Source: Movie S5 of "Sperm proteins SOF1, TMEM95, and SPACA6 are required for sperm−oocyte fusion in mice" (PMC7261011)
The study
The authors use CRISPR-Cas9 to delete, one gene at a time, three testis-enriched mouse genes (Sof1, Tmem95, Spaca6) predicted to encode membrane proteins, and test male fertility and how the sperm behave with oocytes.

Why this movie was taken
It belongs to the in vitro fertilization (IVF) tests of Spaca6 knockout males (del/del, 8,085-bp deletion). Sperm from the cauda epididymis were added to wild-type, cumulus-intact oocytes in TYH medium; the paper examines IVF oocytes after 6 h, and scores fertilization by the presence of two pronuclei. The movie is a single panel showing a group of oocytes, with no fluorescent marker described and no control alongside. No labels, clock or scale bar are visible in the frames supplied. The exact time of filming, frame interval and scale are not stated; whether the focus was moved during filming is also not stated. The movie was identified from its file number, as nothing in the frames names the genotype.

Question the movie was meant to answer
After IVF with Spaca6 knockout sperm, what state are the oocytes in, and where are any sperm relative to them?

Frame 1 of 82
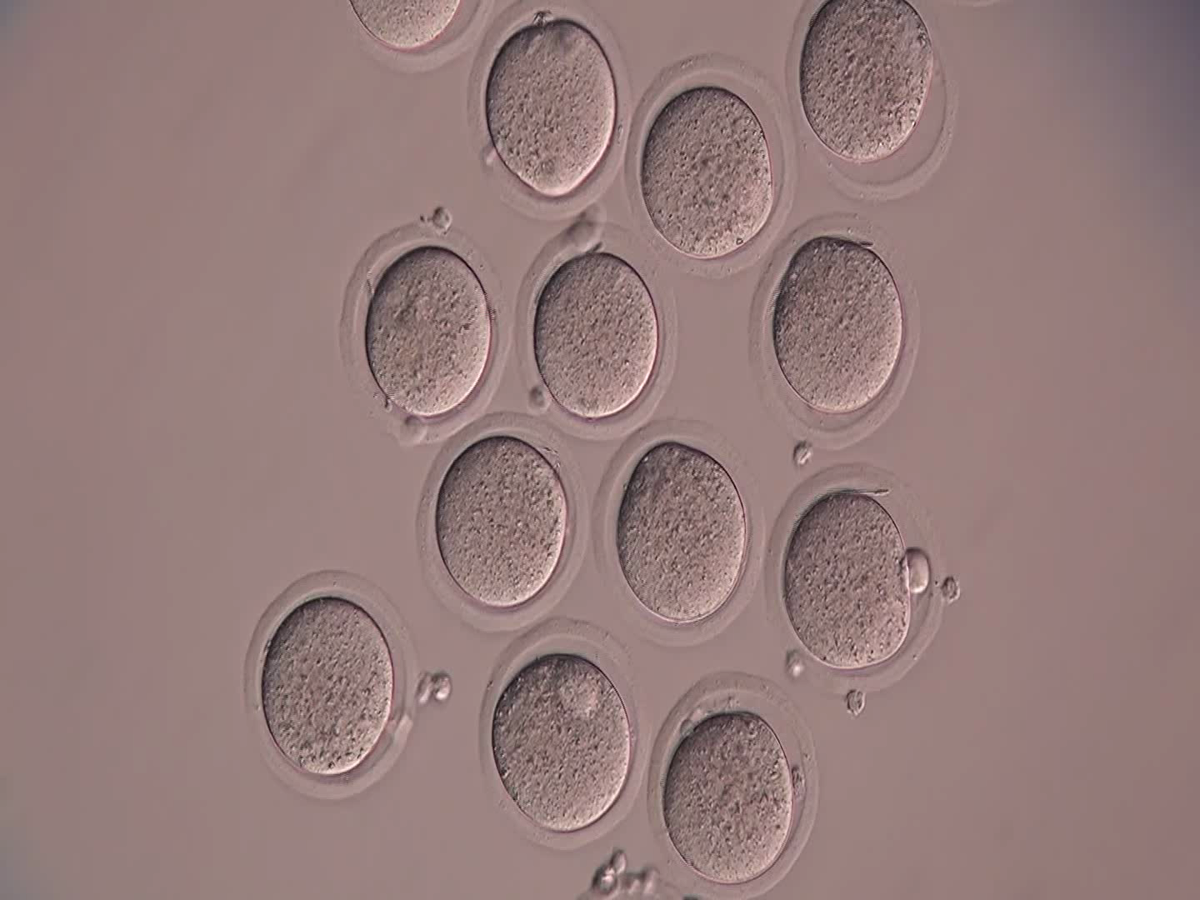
These are ovulated mouse eggs, each a granular cell inside a transparent glycoprotein coat, the zona pellucida, with the fluid-filled perivitelline space between them. The cumulus cells that surrounded them at insemination have largely dispersed, leaving a few rounded cells or fragments nearby. Normally, an acrosome-reacted sperm crosses the zona, binds the egg plasma membrane (in mice, through sperm IZUMO1 and egg JUNO) and fuses with it. Fusion triggers calcium oscillations, cortical granule release and completion of meiosis II, and two pronuclei form over the following hours. The experiment asks which of these steps fails, if any, when sperm lack SPACA6.

Most eggs here look intact but show no clear pair of pronuclei, as expected of eggs still arrested in metaphase II, although a single focal plane could miss them. All look equally oval in the same direction, which is probably a squeezed picture and not egg shape. One egg in the lower group has a round, smooth area in its cytoplasm, which might be a granule-poor zone around the meiotic spindle, a pronucleus or a vacuole. Another carries a rounded body beside its surface, probably a polar body. Thin, dark slivers lie between zona and egg membrane in several eggs. They could be sperm that have crossed the zona without fusing, but one still frame cannot separate them from debris or membrane folds; movement would.

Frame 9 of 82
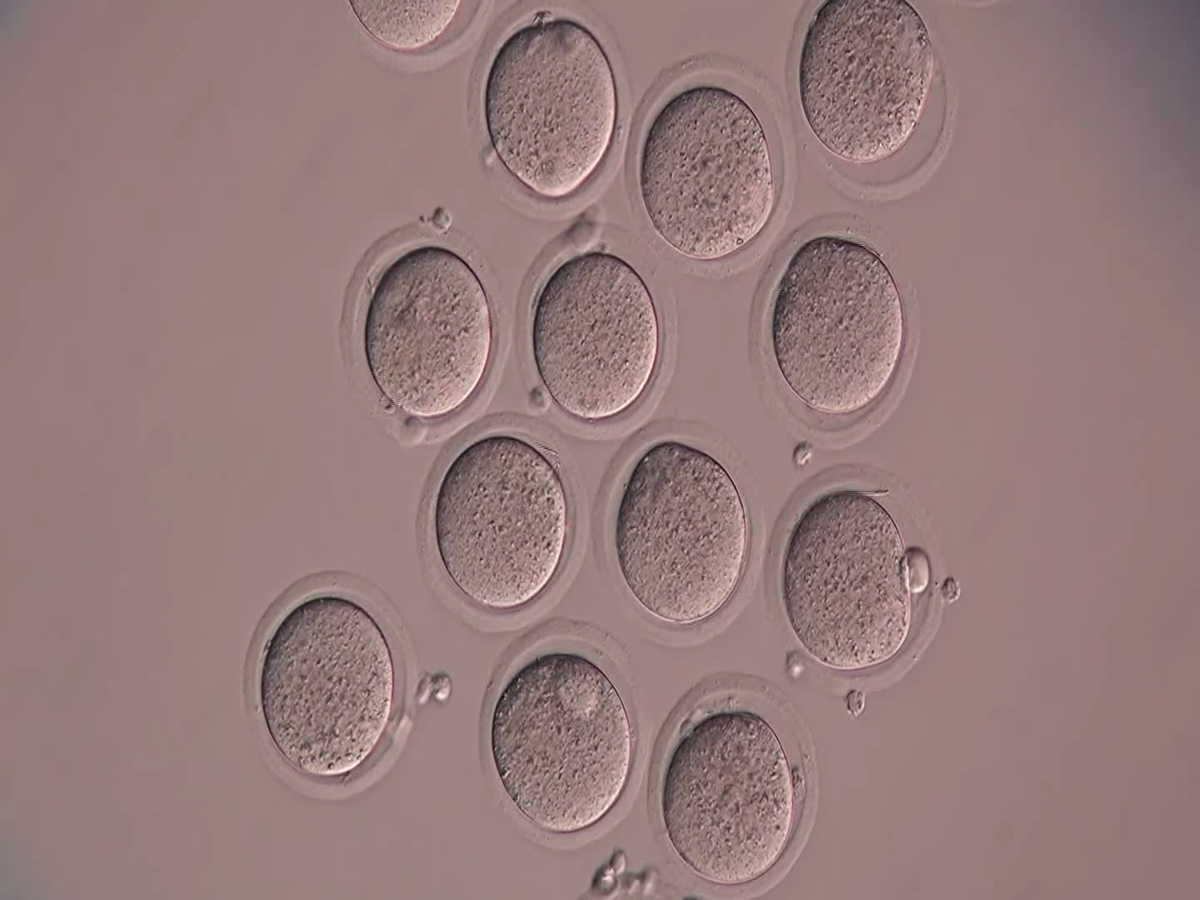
Live sperm inside the zona are probably turning some of the eggs. In the third-row egg at the edge of the group, the cytoplasmic granules move together by about 3° counterclockwise, and the outer second-row egg nearest to it turns about as far clockwise. Their zonae and the still eggs elsewhere do not turn with them, so neither stage drift nor flow in the medium explains it. Fine strands beat beside both turning eggs. A flagellum pushing against the membrane in so narrow a space is the likeliest motor.

In the second-row egg at the opposite end, a dark line along the top of the cell, between zona and egg membrane, thins into fine strands arching over the membrane, then gathers again a little farther round the rim. This fits a flagellum swinging to a new place, not debris or a fold.

If so, these sperm have crossed the zona yet remain in the perivitelline space, which would put the block at the egg membrane. Whether they fail to bind or to fuse cannot be seen here. The single smooth area in the lower egg stays put, in an egg that does not turn, without a clear second pronucleus.

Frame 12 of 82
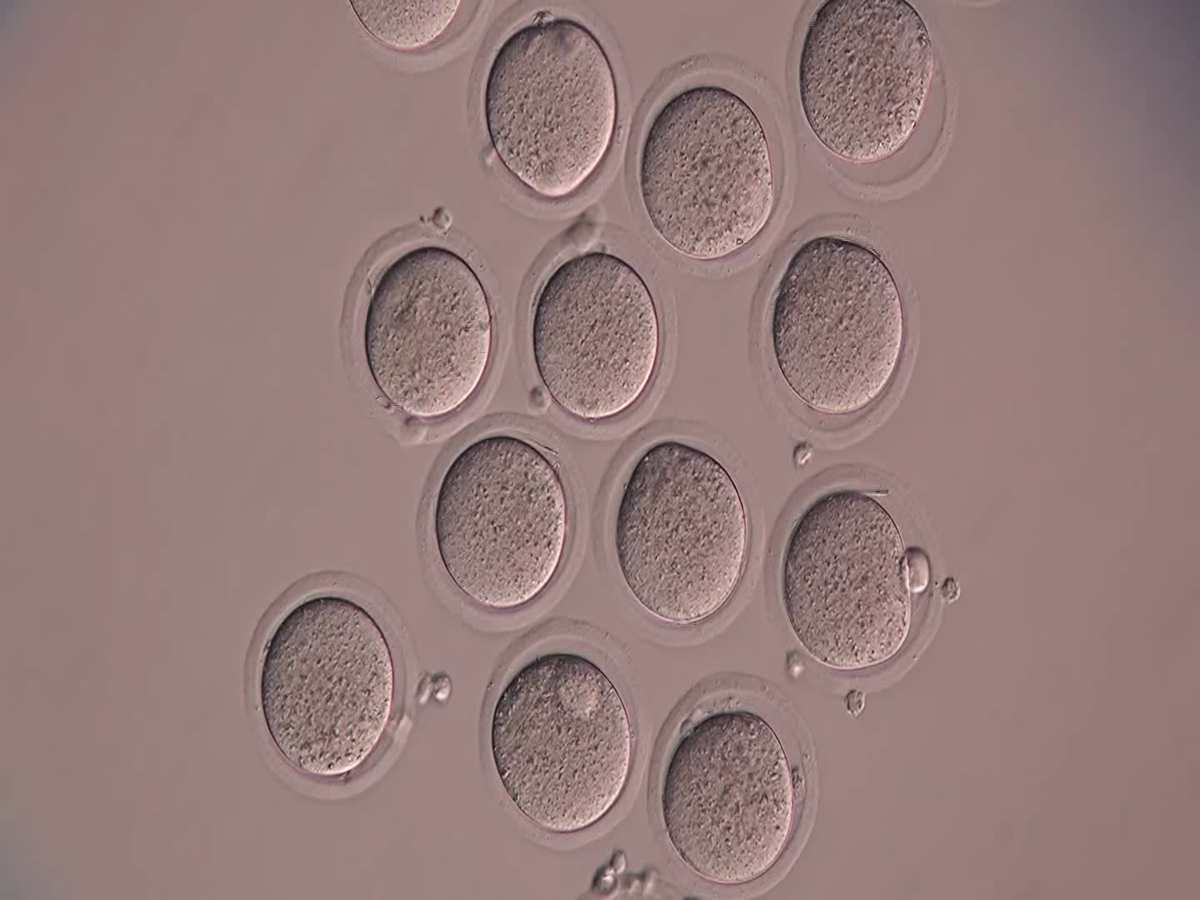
Sperm probably keep beating inside the zona of the third-row egg at the edge of the group while that egg goes on turning. The fine lines between zona and egg membrane change in number and contrast from frame to frame, and the granules rotate about another 1° counterclockwise inside a zona that stays still. Debris or membrane folds should neither change shape this quickly nor move a cell, so flagella are the likelier explanation. This strengthens the earlier inference that at least some sperm get through the zona.

In the outer second-row egg nearest to it, a small dark mark becomes distinct at the egg's margin, on the side facing its neighbour. It may be another part of a sperm entering the focal plane, but I cannot identify a head or tail.

Continued beating would mean these sperm are alive and not fully incorporated. In normal fertilization flagellar oscillation arrests at fusion, before the head is engulfed (PMC12894720). Binding without fusion remains possible, and no egg shows a new pronucleus.

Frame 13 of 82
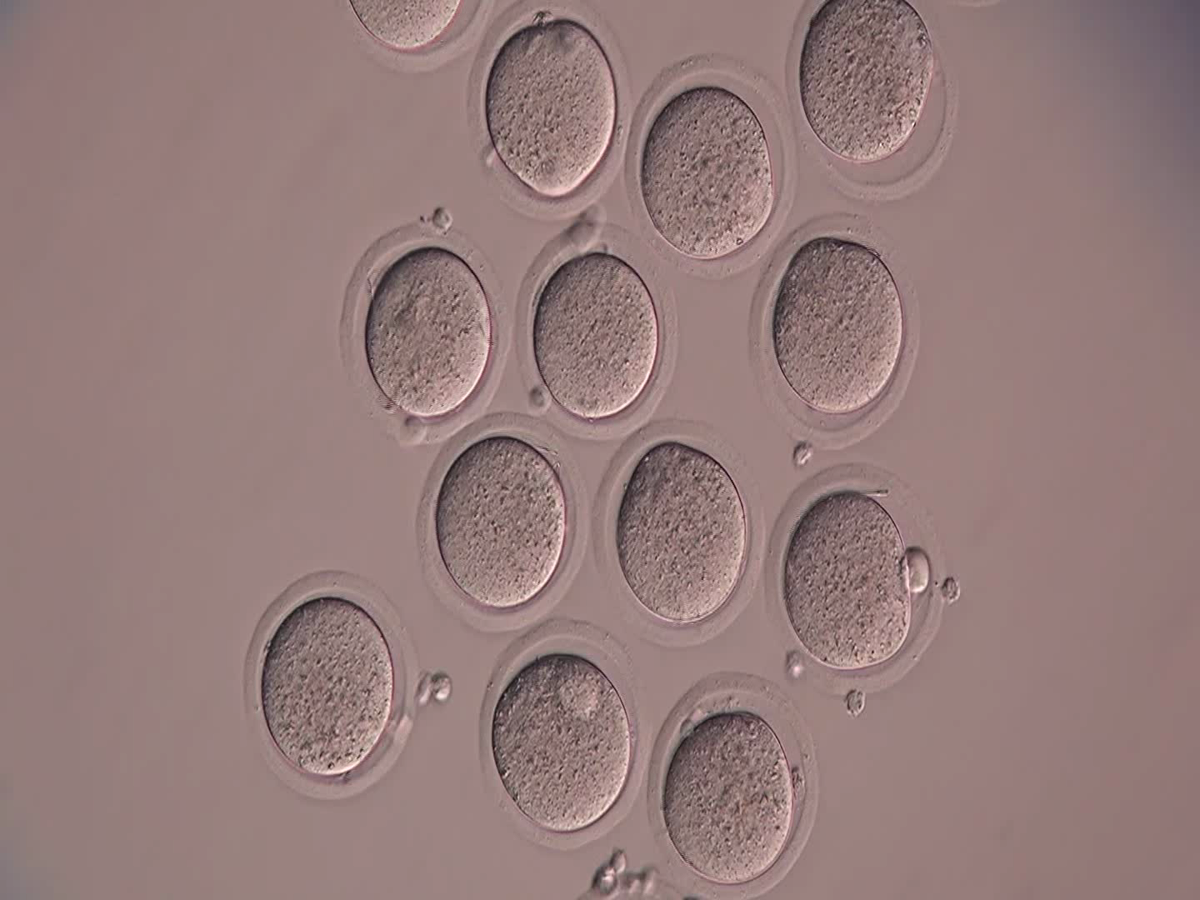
The sperm near the second-row egg that gained a marginal mark probably still moves its flagellum. Over this single step the compact mark gives way to a fine oblique line ending at the egg's edge, while the egg's outline stays fixed. A tail sweeping through the focal plane would look like this, and it makes a sperm a better explanation for the mark than a granule or fold. The line overlaps the egg's rim, so the sperm may lie above or below the egg in the perivitelline space rather than in its cytoplasm.

In the third-row egg, the strands beside the membrane also shift slightly but stay in the same small area. The sperm there may be tethered by the head, or simply confined by the narrow space; with no head resolved, binding is unproven. The eggs do not visibly change, and no pronuclear pair appears, but an interval this short says little about activation.

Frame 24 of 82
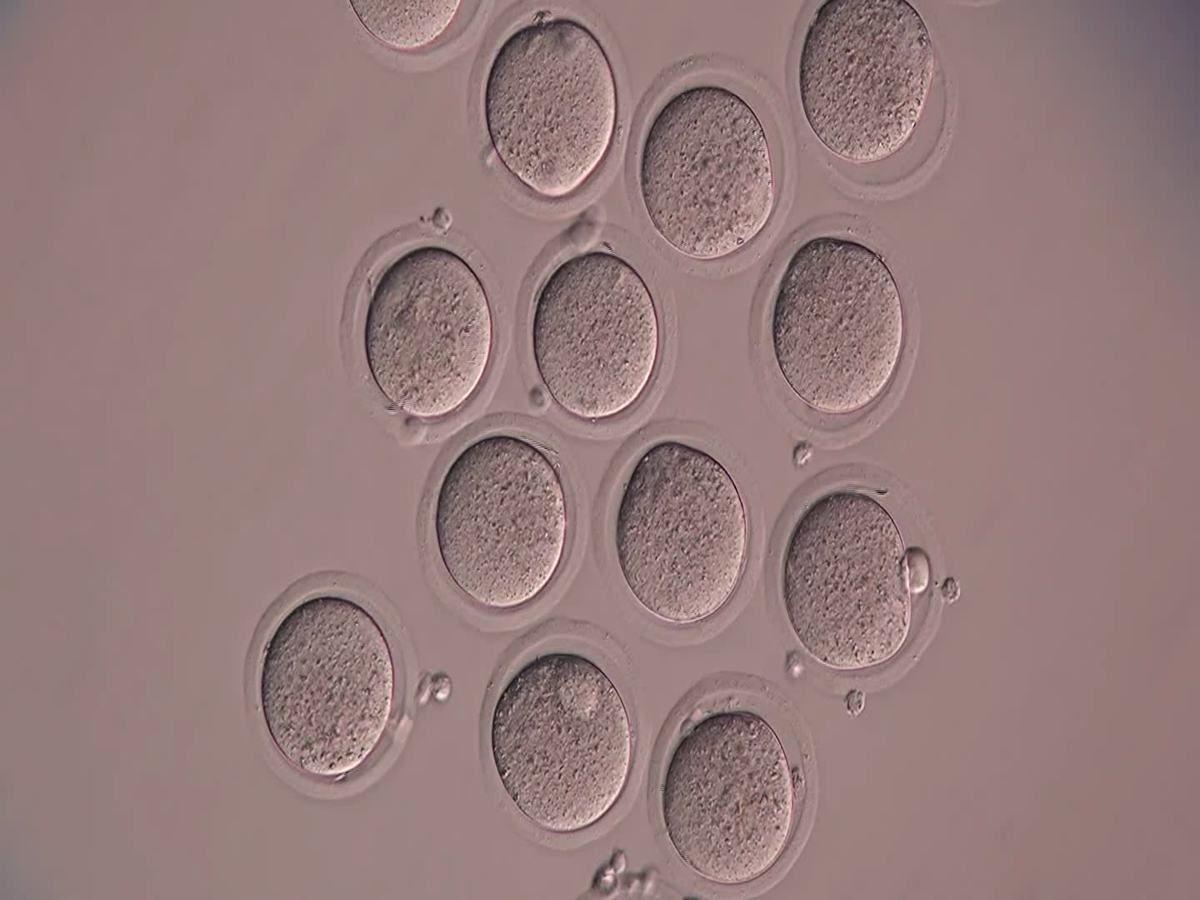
Sperm are now probably active inside the zona of several eggs, and the third-row egg at the edge of the group is carried round by about 4 to 5° more, still counterclockwise. In the egg with the rounded body beside it, the long sliver between zona and membrane first lies nearly flat, then tilts and shortens, and ends as a dark outer end with faint, flatter strands, while the egg and the rounded body stay put. A flagellum swinging partly out of focus would explain this, so this sliver, which earlier looked stationary, is better read as a live sperm than as debris or a membrane fold.

In the middle second-row egg, a dark mark above the membrane swings from upright to lean clockwise along the egg, about an outer end that stays near the zona. The egg rocks about 1° clockwise, the same way as the mark, so this too is probably a flagellum pushing the cell. The oblique line at the neighbouring egg's margin has gone, consistent with a tail leaving the focal plane.

Repeated movement in separate eggs supports zona passage with sperm still unfused. No egg gains a pronuclear pair, and binding remains unresolved.

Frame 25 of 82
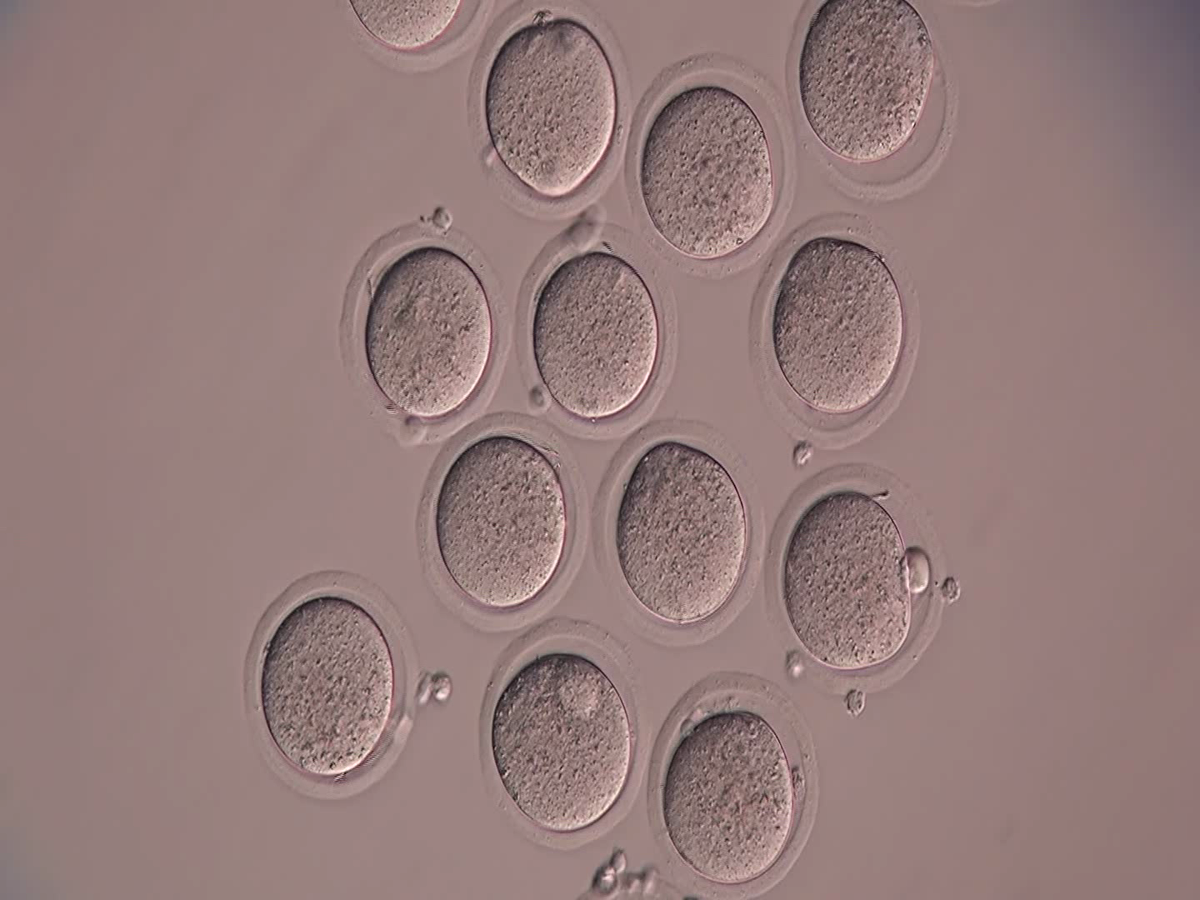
The probable sperm beside the egg with the rounded body keeps moving its flagellum while one end stays in place. The dark outer end holds its position between zona and egg membrane, but the rest changes from faint, nearly flat strands to a short line sloping down toward the egg, as expected of a tail moving quickly or partly out of focus.

The fixed end may be a head held at one spot, a bend pressed against the zona, or a tail still gripped where the sperm came through it. It appears to sit off the egg membrane, near the inner face of the zona, so its stillness is not evidence of binding to the egg.

No line can be made out at the margin of the outer second-row egg, while the mark above its neighbour stays put over this single step. The eggs themselves do not visibly change or turn in so short a time.

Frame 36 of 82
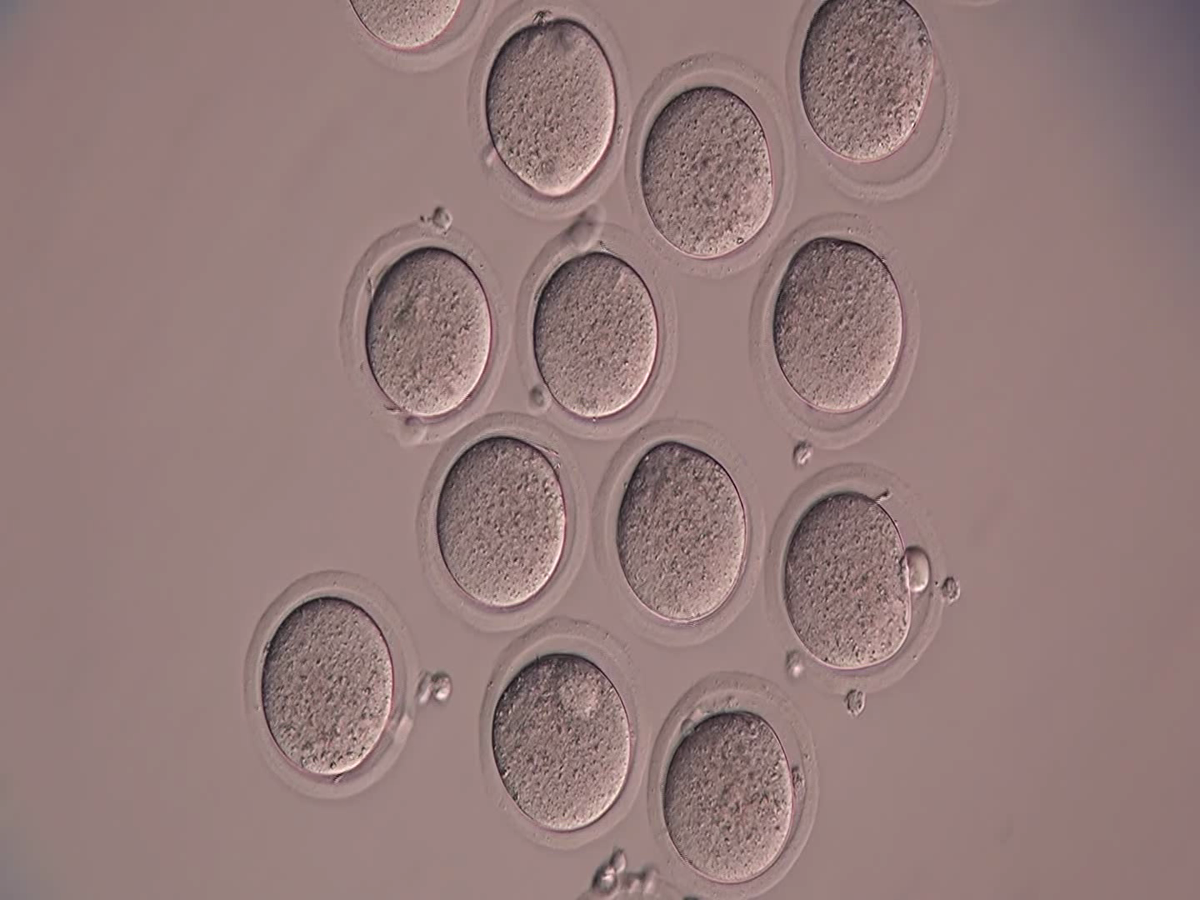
Sperm probably keep beating inside the zona without gaining entry to the eggs, and the third-row egg at the edge of the group turns about 3° farther counterclockwise. Beside the egg with the rounded body, the outer end of the sliver stays in nearly the same place while the rest changes length and angle, ending as a short, sloping mark. This repeats the earlier pattern of a flagellum swinging around a held or trapped point, so this sperm has neither swum free nor visibly been taken up.

The dark mark above the middle second-row egg extends for a time into a fine strand lying clockwise along the membrane, then thins, which suggests a long flagellum of which the mark is only the part in focus. That egg's clockwise rocking slows almost to a stop. In the third-row egg, the strands shift but remain beside the same spot on the zona, while the egg's granules slide past underneath.

No pronuclear pair appears. Continued motility favours sperm that remain unfused, but does not show whether they are bound.

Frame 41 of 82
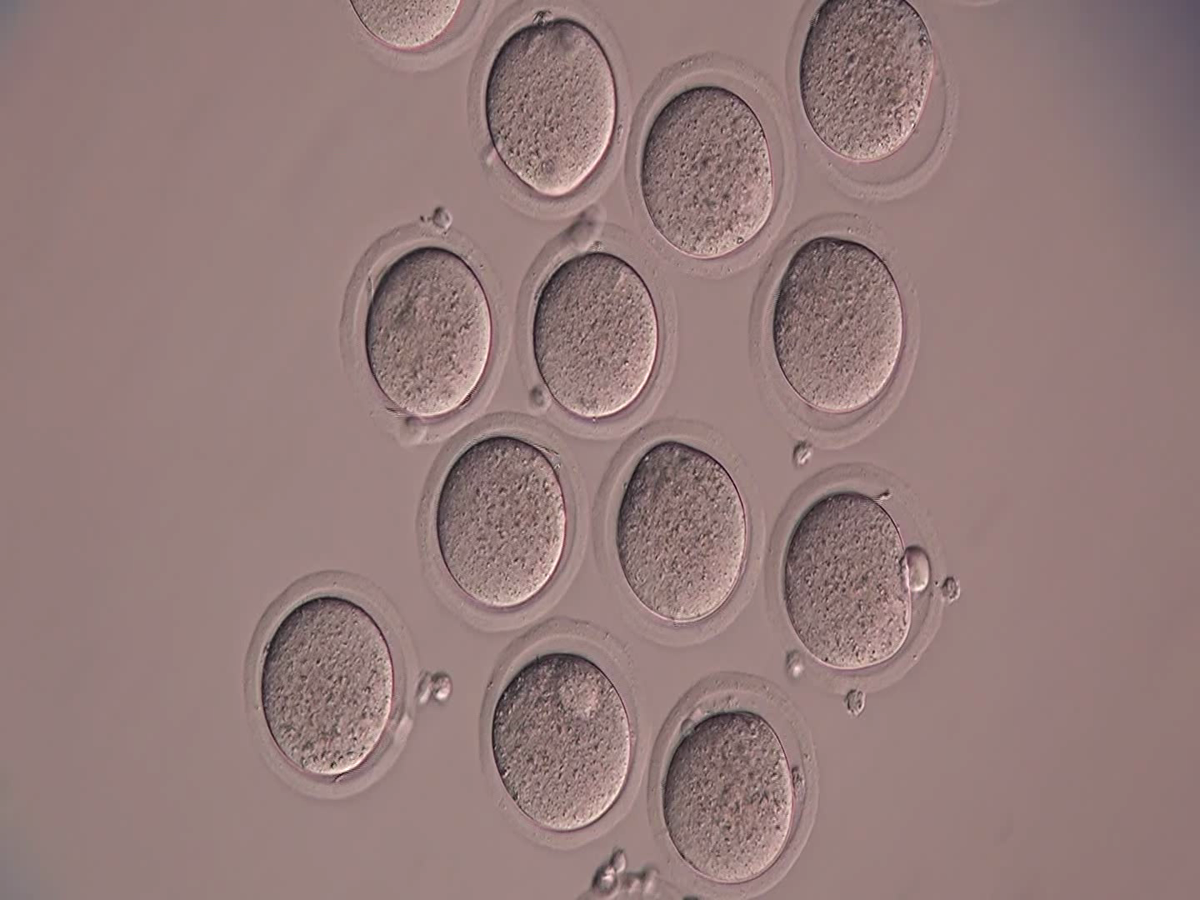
Sperm inside the zona probably keep beating without leaving their places, while the third-row egg's rotation nearly pauses, at under 1° over this interval. Beside the egg with the rounded body, the flagellum again changes angle, from a short, steep mark to a nearly flat line and back to a short slope, with its outer end still in place. Above the middle second-row egg, the flagellum begins to swing back. At the margin of the outer second-row egg, fine lines shift and spread, and that egg, which earlier turned clockwise, is now turning slowly counterclockwise.

Fertilization normally also changes the egg's coat: after fusion, cortical granule enzymes cleave the zona protein ZP2, so later sperm bind poorly and few enter. Probable sperm inside several zonae would fit eggs that never received that fusion signal. In another study, about half of eggs inseminated with Spaca6-null sperm held sperm in this space, against about 8% with wild-type sperm (PMC7093486). The inference is indirect, because a few sperm can cross before the block forms, and the number per egg cannot be counted in one focal plane. No pronuclear pair appears.

